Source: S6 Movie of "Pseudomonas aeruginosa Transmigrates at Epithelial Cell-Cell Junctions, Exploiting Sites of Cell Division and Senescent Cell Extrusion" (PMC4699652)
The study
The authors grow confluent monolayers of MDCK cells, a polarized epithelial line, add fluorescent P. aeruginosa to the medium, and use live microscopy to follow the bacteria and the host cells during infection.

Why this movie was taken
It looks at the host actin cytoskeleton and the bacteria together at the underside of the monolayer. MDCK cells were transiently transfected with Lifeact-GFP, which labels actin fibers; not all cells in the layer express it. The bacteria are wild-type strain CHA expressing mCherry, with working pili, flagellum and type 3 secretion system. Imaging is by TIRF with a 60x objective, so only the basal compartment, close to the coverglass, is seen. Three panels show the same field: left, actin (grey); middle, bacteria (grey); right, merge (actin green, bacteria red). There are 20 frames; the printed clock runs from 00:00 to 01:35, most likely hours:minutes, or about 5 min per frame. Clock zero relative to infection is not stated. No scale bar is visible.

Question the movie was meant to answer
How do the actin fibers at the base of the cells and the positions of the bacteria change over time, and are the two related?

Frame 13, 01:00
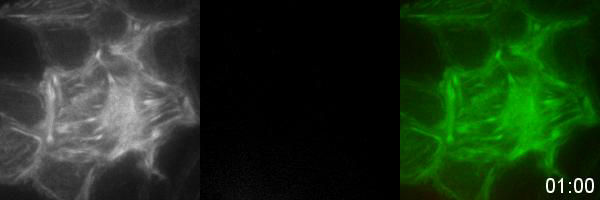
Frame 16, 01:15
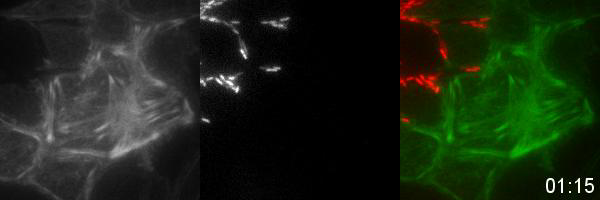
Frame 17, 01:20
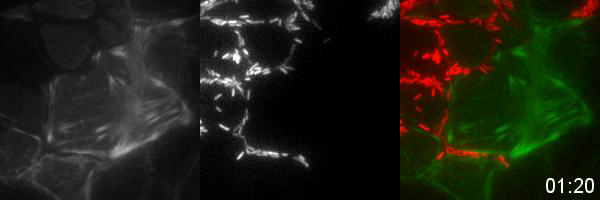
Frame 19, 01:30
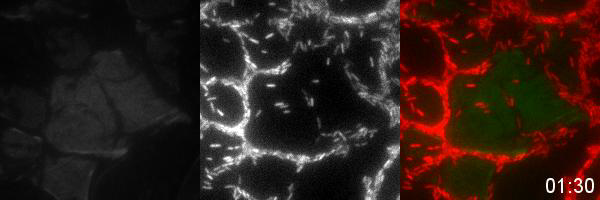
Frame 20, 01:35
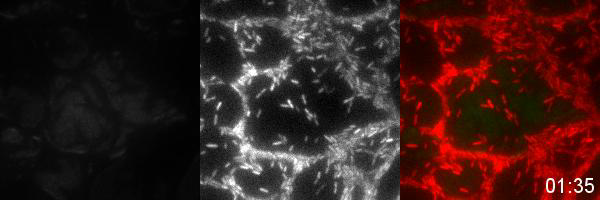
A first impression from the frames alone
Cells contacted last are overrun first: contact time does not predict basal invasion. Seen: files of rods reach the left and upper-left cells at 01:10-01:20, yet at 01:35 these cells still have largely rod-free undersides ringed by dense border bacteria. The upper-right and lower-right regions gain dense rods only at 01:25-01:30, and by 01:35 they are crowded across most of their underside. Inference: a clock that starts at border contact and ends with toxin-driven detachment does not fit alone. Cells may differ in adhesion strength, injected dose or detachment by tension. Alternatively, the right side may receive a much larger influx, perhaps through a second crossing site. This could expose a cell-level resistance variable that the actin-loss account does not include.

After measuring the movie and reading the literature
Late bacterial crowd mostly follows cell borders
Bacteria pile up on the right of the field within the last ten minutes, but mostly near the borders of faintly labelled cells and after entering from several edges of the picture, so this one movie does not show that cells touched later are more easily overrun.

No test of toxin dose, adhesion or the wider field is possible here, so cause is untested. What can be tested is where the late crowd lies and whether contact order matters.

The unevenness is real. Rods border the left cells from 01:10-01:15; at 01:35 their undersides hold 1-15% bright bacterial pixels, while the lower-right region climbs from 0 to 58% in ten minutes. But the last-touched upper-right cell ends at only 19%, and two left cells had reached about 30% before falling.

The 'lower-right cell' is several dim cells. Actin averaged before the crowd shows faint borders, and at 01:35 rod coverage drops from 71% at a border to 10% far from one. Against shifted copies of the rod pattern, border bias exceeds chance in 3 of 4 regions: lower right, upper right and left. It is borderline in the lower right with a stricter border cut-off, and absent in the small top cell, which is covered throughout. So the crowd is mostly near borders, with real spill beneath cells.

Several measurements go against a simple supply account. The top cell, 1 of 9 footprints, was overrun within 5 min of contact. Later-contacted footprints tend to shorter delay (p 0.16) and higher final coverage (p 0.13), neither significant. In the tracking movie, blocks reached early enough to fill show later arrival with more crowding (rho +0.34), although all blocks give -0.43. I also withdraw one argument: contact time correlates with first entry (0.74), but shuffled delays do as well (0.79), so this is arithmetic.

Local supply remains the more economical reading. Rods enter at the top-right corner by 01:20 and at the right and bottom edges by 01:30, so true contact times on the right are unknown. Uneven pools appear in 2 of 3 other movies opened. Rising haze may inflate the last frame; coverage there halves with a higher threshold.

The source paper describes the parts: spread from entry sites, cohorts, rafts under junctions, actin loss before entry, retraction and detachment. Its S3 Fig shows dense rods around a cell with few beneath; Fig 4A stops before the last two frames. What is left is an inconclusive nine-footprint comparison. A wider field with all borders labelled and an injection reporter would decide it.

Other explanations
1. Cell-level differences in resistance: about 15%. For: 1 of 9 footprints (G) overrun within one frame; A stays at 1% with rim about half occupied; delay trend rho -0.51. Against: p 0.16; rods passed under A at frame 17; H, last touched, is not overrun. A's early actin fall is weak evidence, since A is almost unlabelled.
2. Right-hand cells contacted earlier outside the frame: about 50% as a contributor. For: edge entry. Against: not testable here.
3. Focus or haze inflating frame 20: about 10% as main cause. For: haze to 56 and threshold dependence. Against: individual rods resolved there.
4. Rods released as left cells detach: about 20% as contributor. For: falls in C and D at frame 20; the paper reports release. Against: left rims remain dense.

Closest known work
Nearest: PMC4699652 (opened, source): same border-led spread, retraction, and sparse rods under ringed cells; left over is only the per-footprint comparison of contact time and crowding, which is inconclusive. PMC10062669 (opened, passages): review of radial basal spread and toxin-driven retraction, no cell-level timing seen. PMC4816407 (opened, passages): chemotactic swarming to wounded airway cells, a possible source of sudden influx; differs in being wounds, not basal spread. PMC5930308 and PMC13251382 (search abstracts only): heterogeneous secretion-system expression, a possible dose variable.

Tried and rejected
Claim that contact time predicts first entry: withdrawn, because shuffled delays give an equal correlation. Claim that all the right-hand crowd is at borders: narrowed, as cell G fails. Drift and saturation as the whole explanation: too small. Region I as one cell: rejected by actin ridges. Universal later-contact rule: not supported in S7 or S8 overall, though early-reached S8 blocks go its way.

